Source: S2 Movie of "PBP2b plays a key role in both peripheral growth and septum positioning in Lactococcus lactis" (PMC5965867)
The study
The authors examine how the ovoid bacterium L. lactis elongates and divides. They follow the cytoskeletal protein FtsZ and the peptidoglycan-synthesising enzyme PBP2b with fluorescent fusions, and test what PBP2b does in the cell.

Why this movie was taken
It is part of the basic description of the normal cell cycle, without antibiotic treatment to block division. Cells of strain NZ3900 (wild type for this study) carry a multicopy plasmid expressing FtsZ fused at its C-terminus to the yellow fluorescent protein Venus, induced with nisin. They grow on a pad of diluted M17G medium under an epifluorescence microscope. Single panel: yellow is FtsZ-Venus; cell outlines are not shown (the phase-contrast view is a separate movie, S1). The methods give one picture every 10 min for 90-120 min; the exact length of this movie is not stated. No clock or scale bar is visible in the first and last frames.

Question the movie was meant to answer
Where is FtsZ in the cell, and does its arrangement change as cells grow and divide?

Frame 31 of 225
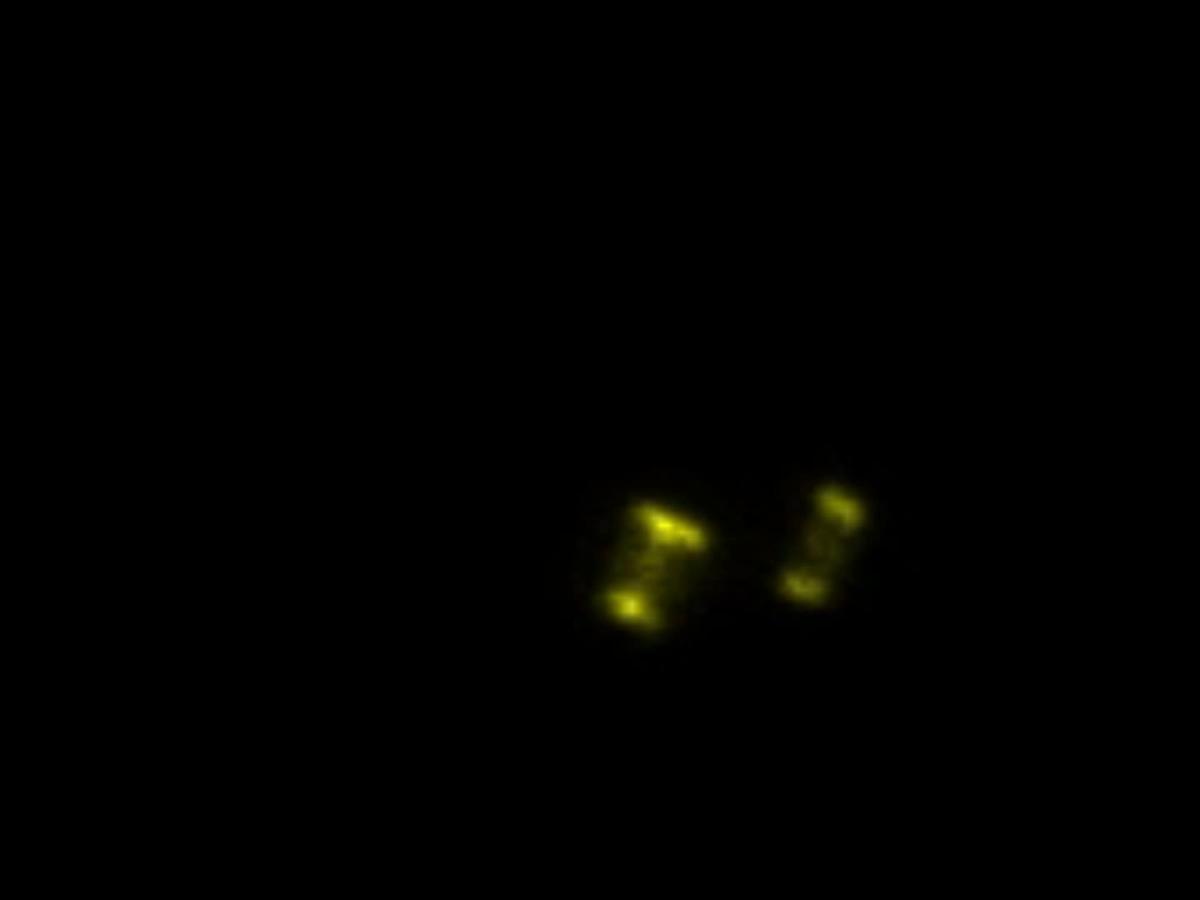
Lactococcus lactis is an ovoid bacterium that divides across its long axis, and FtsZ, a tubulin-like GTPase, marks where it will do so. In bacteria generally, FtsZ filaments assemble under the membrane into a ring at the division site and recruit the enzymes that build the septal wall. In the related ovococcus Streptococcus pneumoniae, FtsZ is seen in mid-to-late division at the closing septum and at both developing equators of the daughters, a three-band pattern [PMC6386697]. The movie asks whether FtsZ in untreated lactococci is redistributed in this way as they grow and divide. FtsZ-Venus is made from a nisin-induced plasmid, presumably on top of native FtsZ, so brightness partly reflects expression level.

Each of two neighbouring cells carries its FtsZ as one band around midcell. The two bright bars in each cell are the opposite edges of that band, where more membrane-bound FtsZ lies along the line of sight, so the long axis runs along the bars. The phase-contrast view of these cells (S1) agrees, and shows them joined end to end at first, like sisters, then lying side by side. Each started with a narrow midcell ring, beside which the brighter cell had a weak second arc; by now the band is roughly half as wide again along the axis. FtsZ is probably beginning to spread from the ring, with a coil or unresolved close rings as alternatives. One cell is brighter, probably because it carries more fusion protein.

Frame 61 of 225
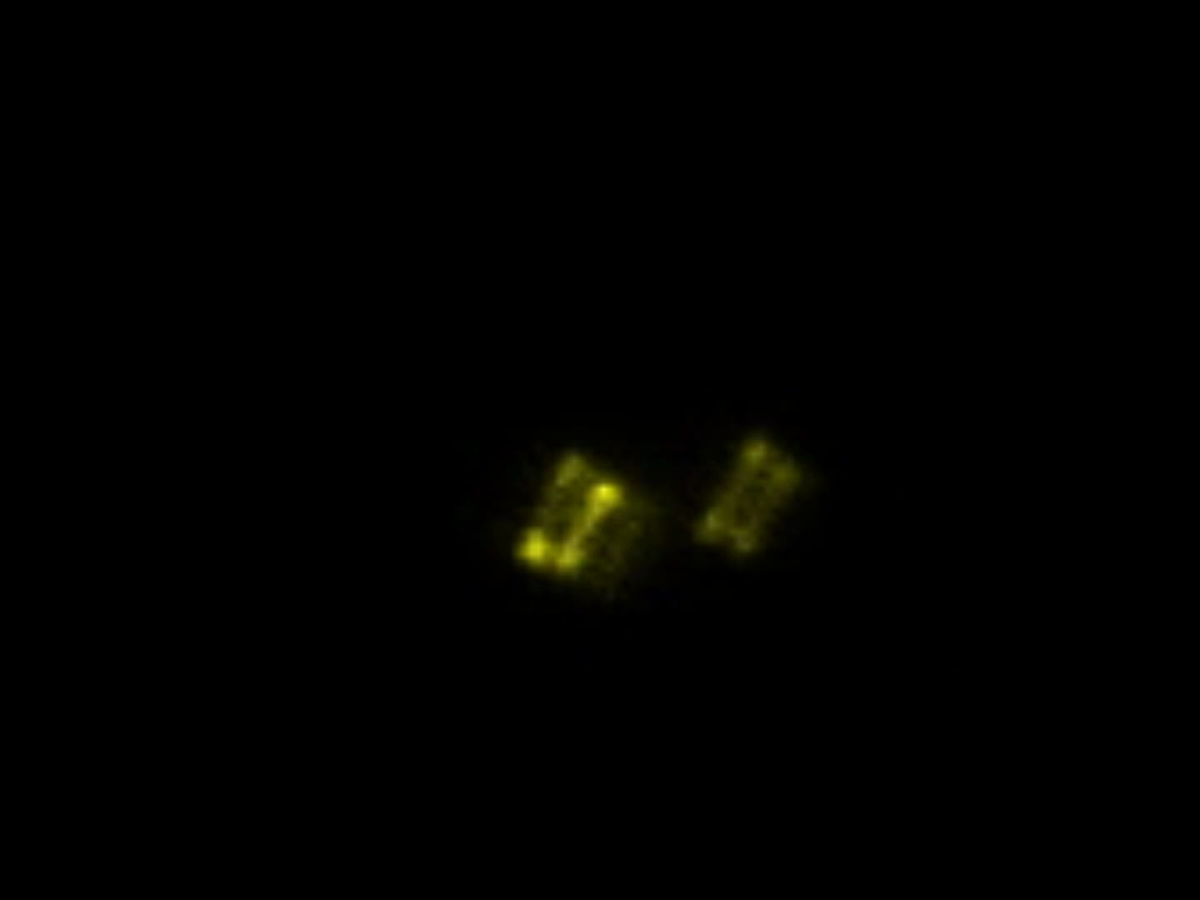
In both cells the broad FtsZ band resolves into two rings, but not symmetrically: one ring stays at midcell and the other emerges on one side of it only. Both are seen as parallel lines with brighter ends, as expected of rings viewed edge-on, and their spacing is about 40% of a ring's length. The midcell ring is therefore probably the future septum and the other a young ring heading for one daughter's equator. In pneumococcus, nascent FtsZ rings likewise move out from the mature septal ring early in division [PMC6386697].

The young ring is already nearly as long as the midcell ring, and neither is clearly constricting. Probably FtsZ filaments turn over and reassemble beside the old site, though a coiled intermediate is possible. The two cells change almost together, as recently separated sisters would. In the brighter cell the midcell ring is the stronger of the two, and a faint haze on its other side could be FtsZ starting toward the second daughter. Each picture seems to have its own display contrast, so overall dimming or brightening says little about FtsZ amount.

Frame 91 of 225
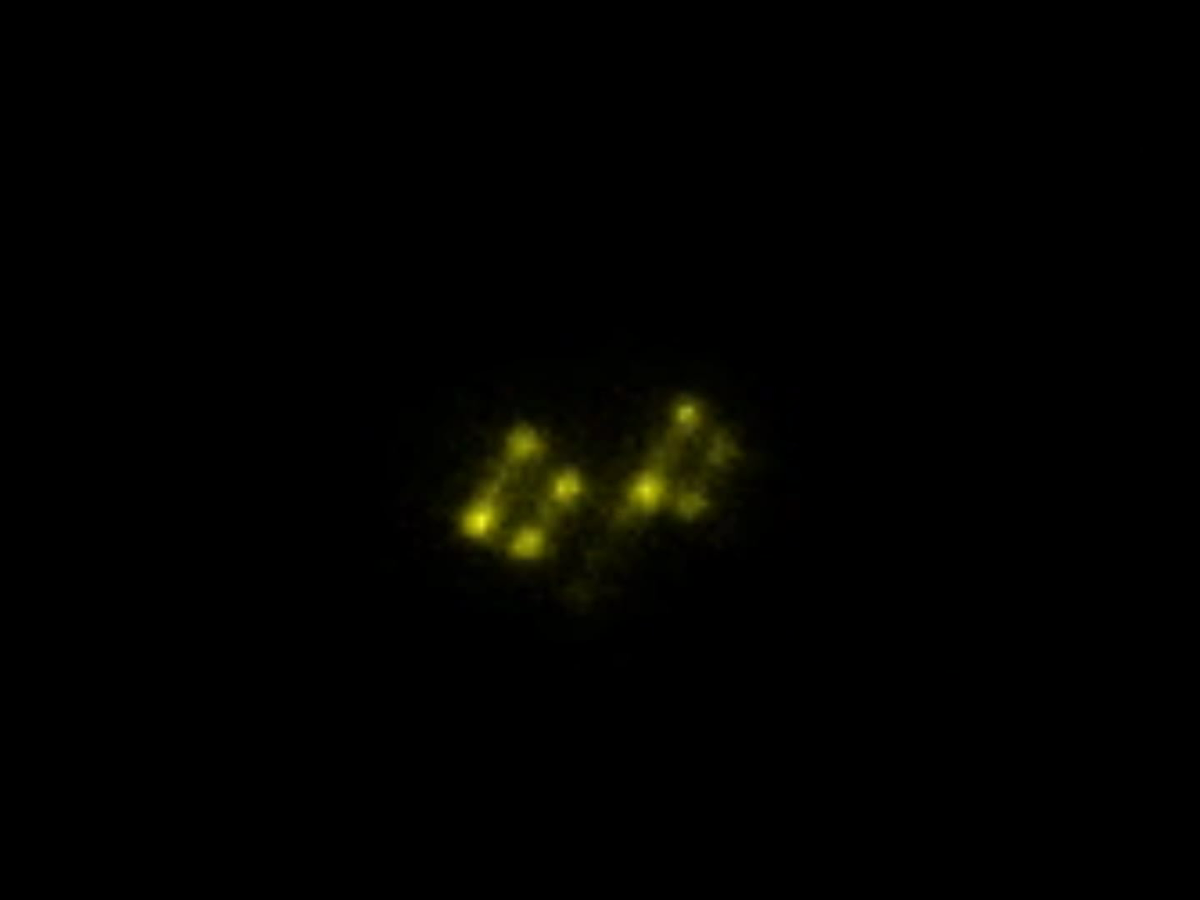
The young ring in each cell moves away from the midcell ring, which stays in place and begins to narrow. Their spacing grows by about two thirds in the brighter cell and about 40% in its neighbour, as expected if the young ring is travelling to one future daughter's equator. Wall growth between the rings could carry it outward while FtsZ subunit exchange rebuilds it. Each ring now shows mainly as two end spots, the membrane seen edge-on. Signal that bridged the pair has largely cleared, favouring separate rings over a persistent coil.

The midcell ring's end spots draw closer, by nearly a fifth in the brighter cell and over a quarter in the other, while the young rings keep their full width. This is probably early septal constriction rather than tilt, since the parallel neighbouring ring does not shorten.

On the other side of the septal ring in the brighter cell, the haze condenses into weak spots and then a faint third ring at about the same distance as the first. FtsZ is therefore probably reaching the second daughter too, later and in smaller amount. No such ring is yet clear in the neighbour.

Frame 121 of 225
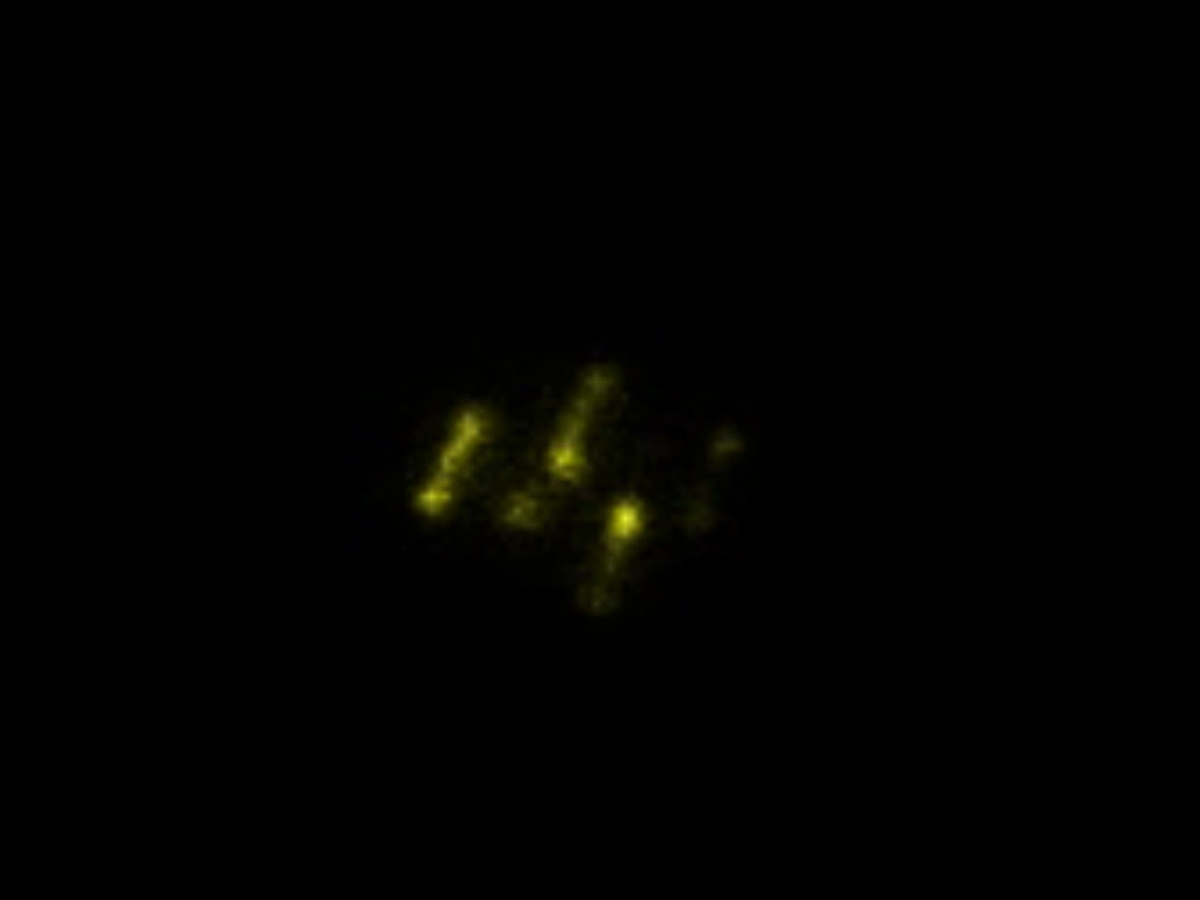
FtsZ is leaving the old septa and loading onto both future daughter equators. In the brighter cell, the middle ring narrows progressively to a dim spot while nearly full-width rings flank it on either side. This looks like septal constriction with disassembly of its FtsZ, and the released subunits probably feed the new rings. The neighbour seems further along: its weaker septal ring shrinks to faint, closely spaced dots and then disappears, leaving a bright ring on one side and a faint pair of edge spots, a young ring, on the other.

The two daughters of each cell therefore acquire detectable rings one after the other. In the brighter cell the outer daughter, away from the neighbouring cell, loaded first; in the neighbour it was the inner one. The flanking rings lie farther from the septal sites, consistent with continued elongation. In the phase-contrast view of the same cells (S1), a deepening cleft lies where each septal FtsZ signal fades, which supports septation, although it does not show when each septum seals.

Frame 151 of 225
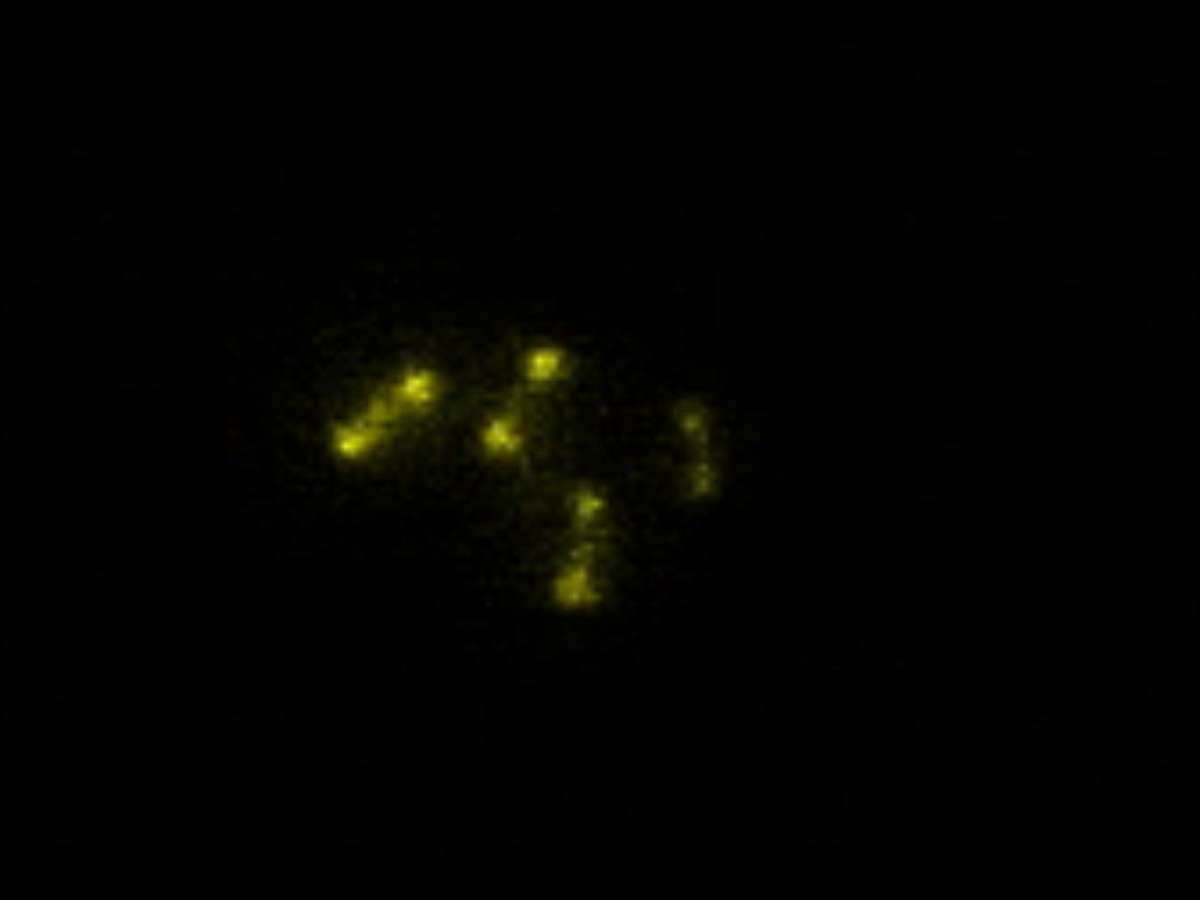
FtsZ has finished leaving the old septa, so each of the four daughters now carries one ring at about its own equator. In the brighter cell, the dim septal spot vanishes first, as expected once septal FtsZ disassembles. The other cell's young ring then fills in from two faint spots to a thin band, consistent with further FtsZ loading, though it remains weakest. All four rings keep nearly their full width, so FtsZ is in place before obvious constriction.

After the septal signal is lost, the rings tilt out of parallel: the two outermost turn in opposite directions by roughly 20-30°, while the inner ones turn less. Sister cells are probably pivoting at new poles as their shared wall splits and growth pushes them apart; the phase-contrast view (S1) shows deep clefts between sisters. The distance between sister rings grows by roughly a quarter in both pairs, consistent with continued elongation. The outer daughter of the brighter cell also swings toward the inner daughter of the other cell, so the cells lying closest together are not always sisters. Shifting brightness between ring ends may be filament turnover or focus.

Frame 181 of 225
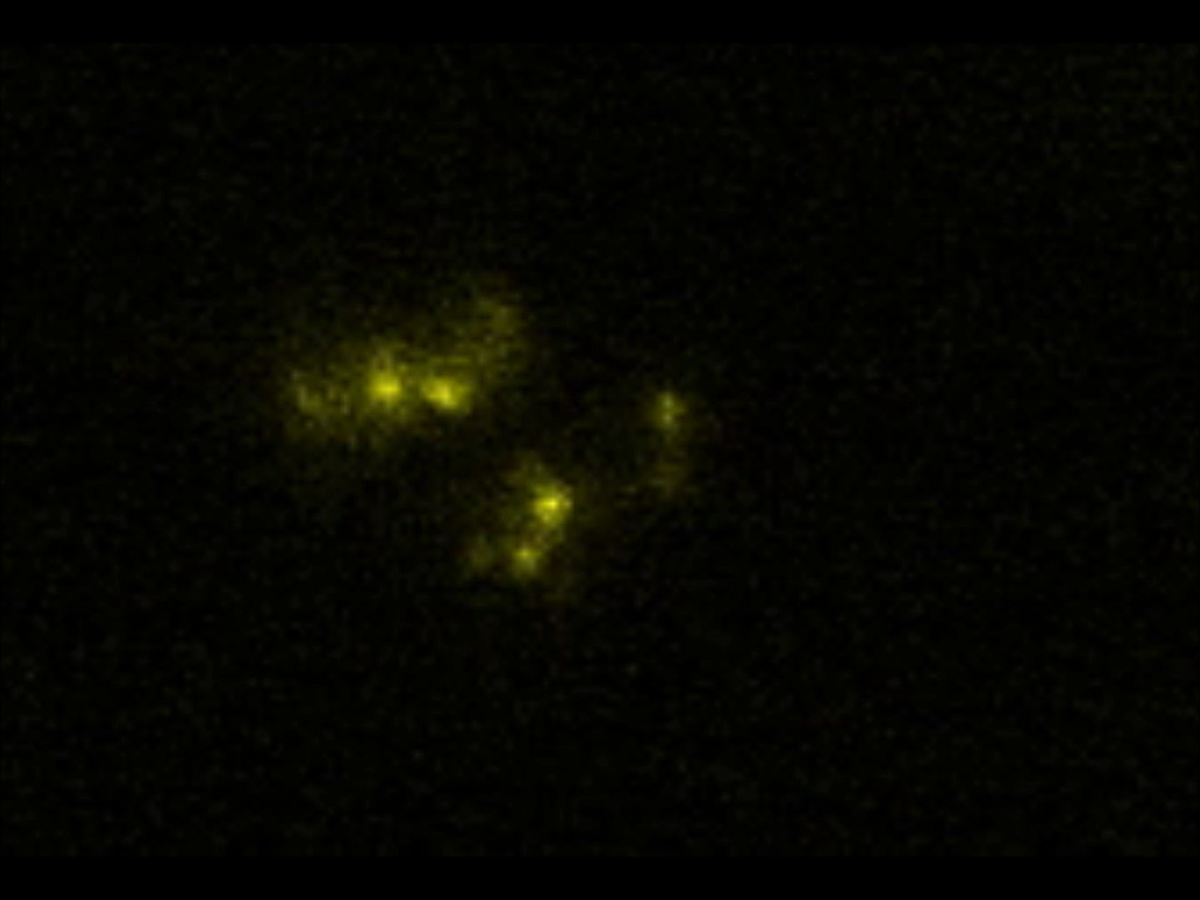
The four daughters keep FtsZ at their equators while the colony repacks, and one now appears to start constricting. The outer daughter of the brighter cell swings a further 30-35°, so it comes to lie alongside the inner daughter of the other cell. The two adjacent bright spots are one end of each of these rings, not a new ring between the cells. These two cells are not sisters: the rotating daughter's own sister is the inner daughter on its other side, which turns less in the same direction. Its swing probably combines pivoting at the split septum with crowding by its new neighbour.

In these two side-by-side cells, FtsZ also spreads along the axis late in the interval: both bands become roughly 1.5-2 times as broad, and their far ends fade into haze. Rings elsewhere in the same picture stay narrow, so general defocus is unlikely, although local tilt remains possible. Filaments may be spreading before they reorganise, as in the broad bands of the first cells.

In the brighter cell's inner daughter, the ring's end spots draw about 30% closer, consistent with early constriction. A faint patch on one side of it could be FtsZ starting to relocate. The other cell's outer daughter keeps its ring nearly full width, so the daughters are not in step.

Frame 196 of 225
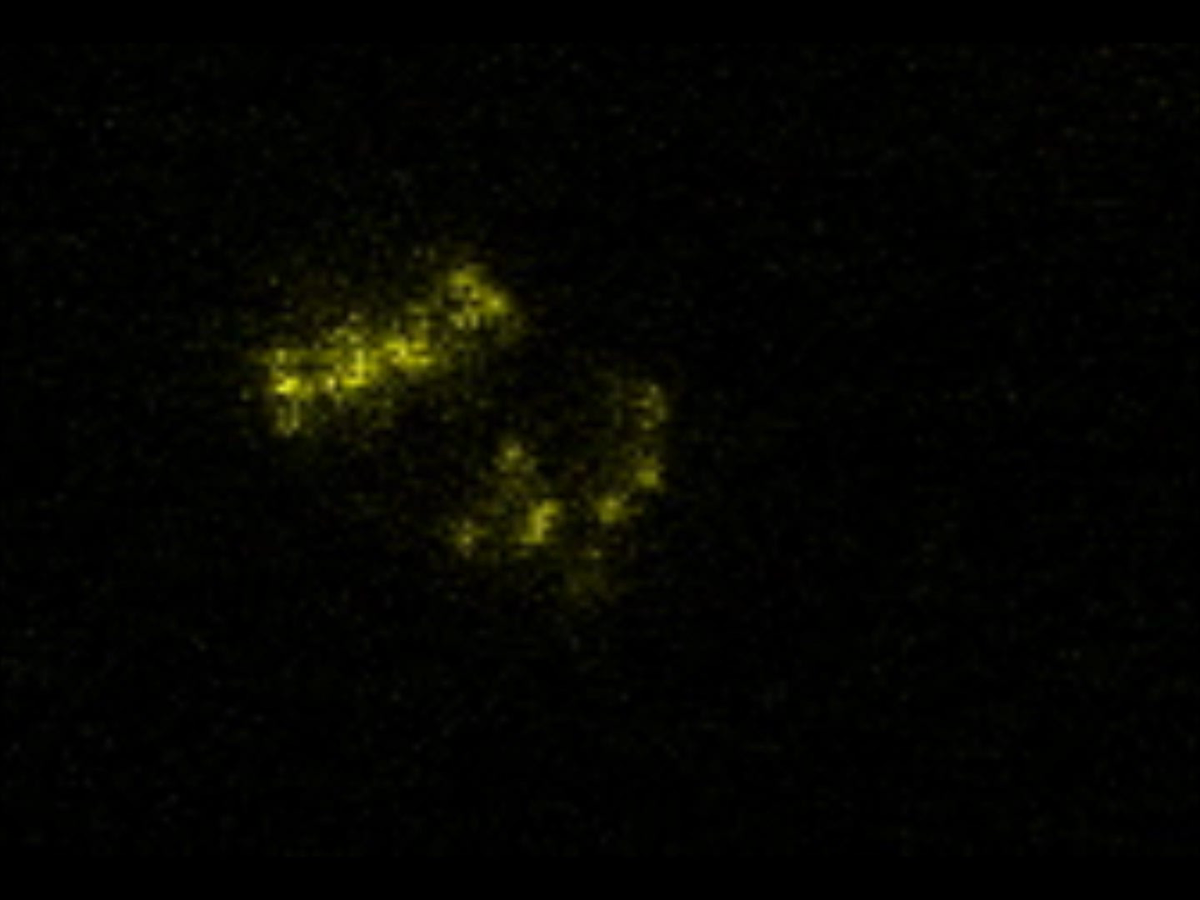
The brighter cell's inner daughter begins another round of FtsZ redistribution, ahead of its sister. Its two ring-end spots have merged into one compact patch at the cleft now visible in the phase-contrast view (S1), consistent with a constricted septal ring losing FtsZ. A broader ring, faintly spotted at both ends, lies on one side, and a bright spot with weak haze on the other is probably its partner. This repeats the earlier switch from septum to new equators and supports reading the faint patch seen before as relocating FtsZ. That bright spot forms an arc with FtsZ in the adjacent outer daughter of the other cell, whose own ring lies near its waist, so the arc spans two non-sister cells.

In the two cells lying side by side, which come from different mothers, signal returns at the far ring ends and FtsZ remains spread along the axis in grainy bands about twice as broad as the narrow rings. Some zones at the cell edges are drawn out across the old ring line, as in the broad bands seen early in the movie. FtsZ is probably spreading before separate rings form. The change comes from one picture to the next, so intermediate steps are unseen.

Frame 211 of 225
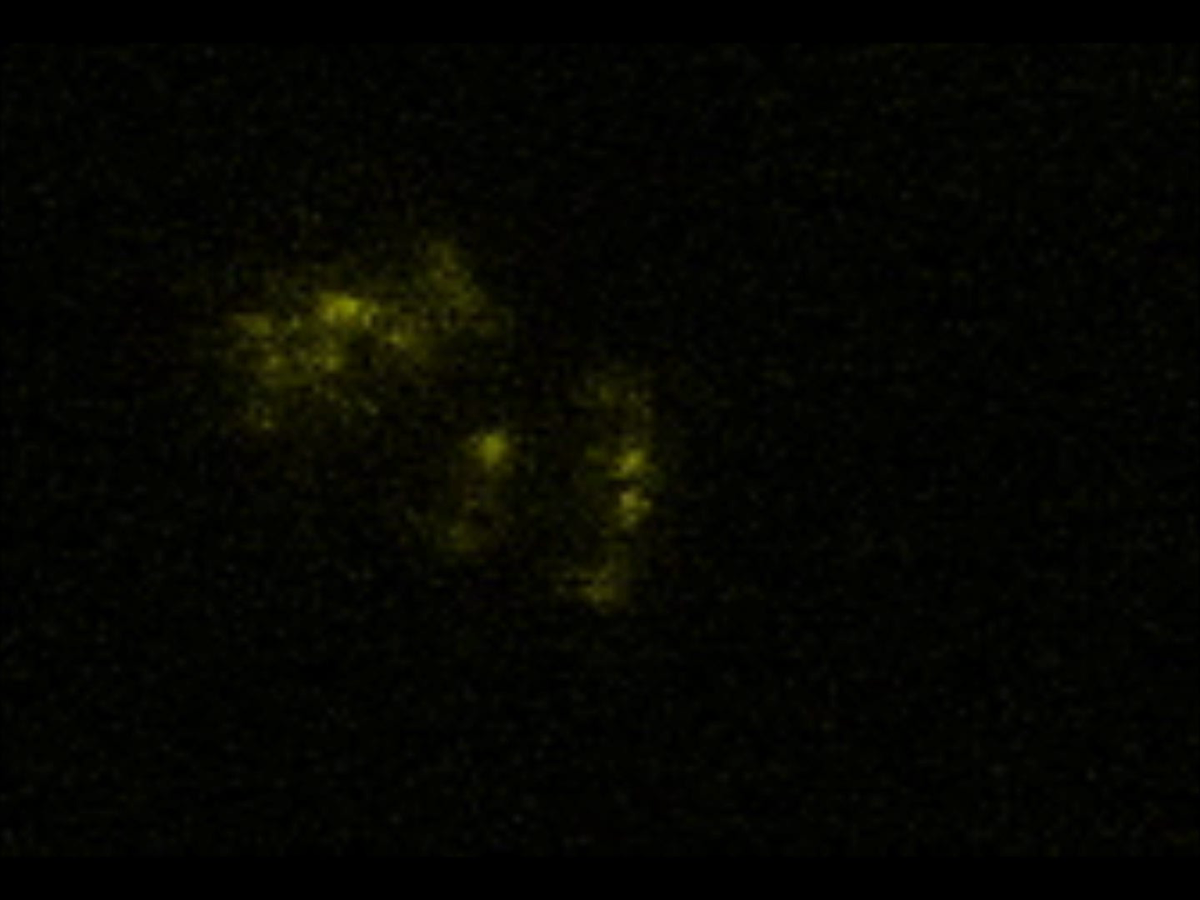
FtsZ has now left the old septum in the most advanced cell, the inner daughter of the brighter starting cell, completing a second switch from septum to new equators. Its compact septal patch is gone, and two FtsZ bands of similar width flank the vacated site at about equal distances, one in each lobe of the cleft cell seen in phase contrast (S1). Each band has a bright spot at one end, so loading or focus is uneven around it. The bands lie roughly 20% farther apart than before, consistent with growth between them.

The far band runs almost end to end with FtsZ in the other cell's outer daughter, so two bright spots face each other across the boundary between these non-sister cells. That daughter is also waisted, and its FtsZ now appears mostly on one side of the waist, perhaps starting its own switch, but the signal is too weak to be sure.

In the two side-by-side cells, FtsZ becomes patchier and spreads still further along the axis, with no clearly separated rings. Filaments may be reorganising before new rings form, but this last picture is the weakest and noisiest, so part of the spread may be blur. Each starting cell thus has one daughter with a still-broad band and one whose division is further on, so even sisters are no longer in step.

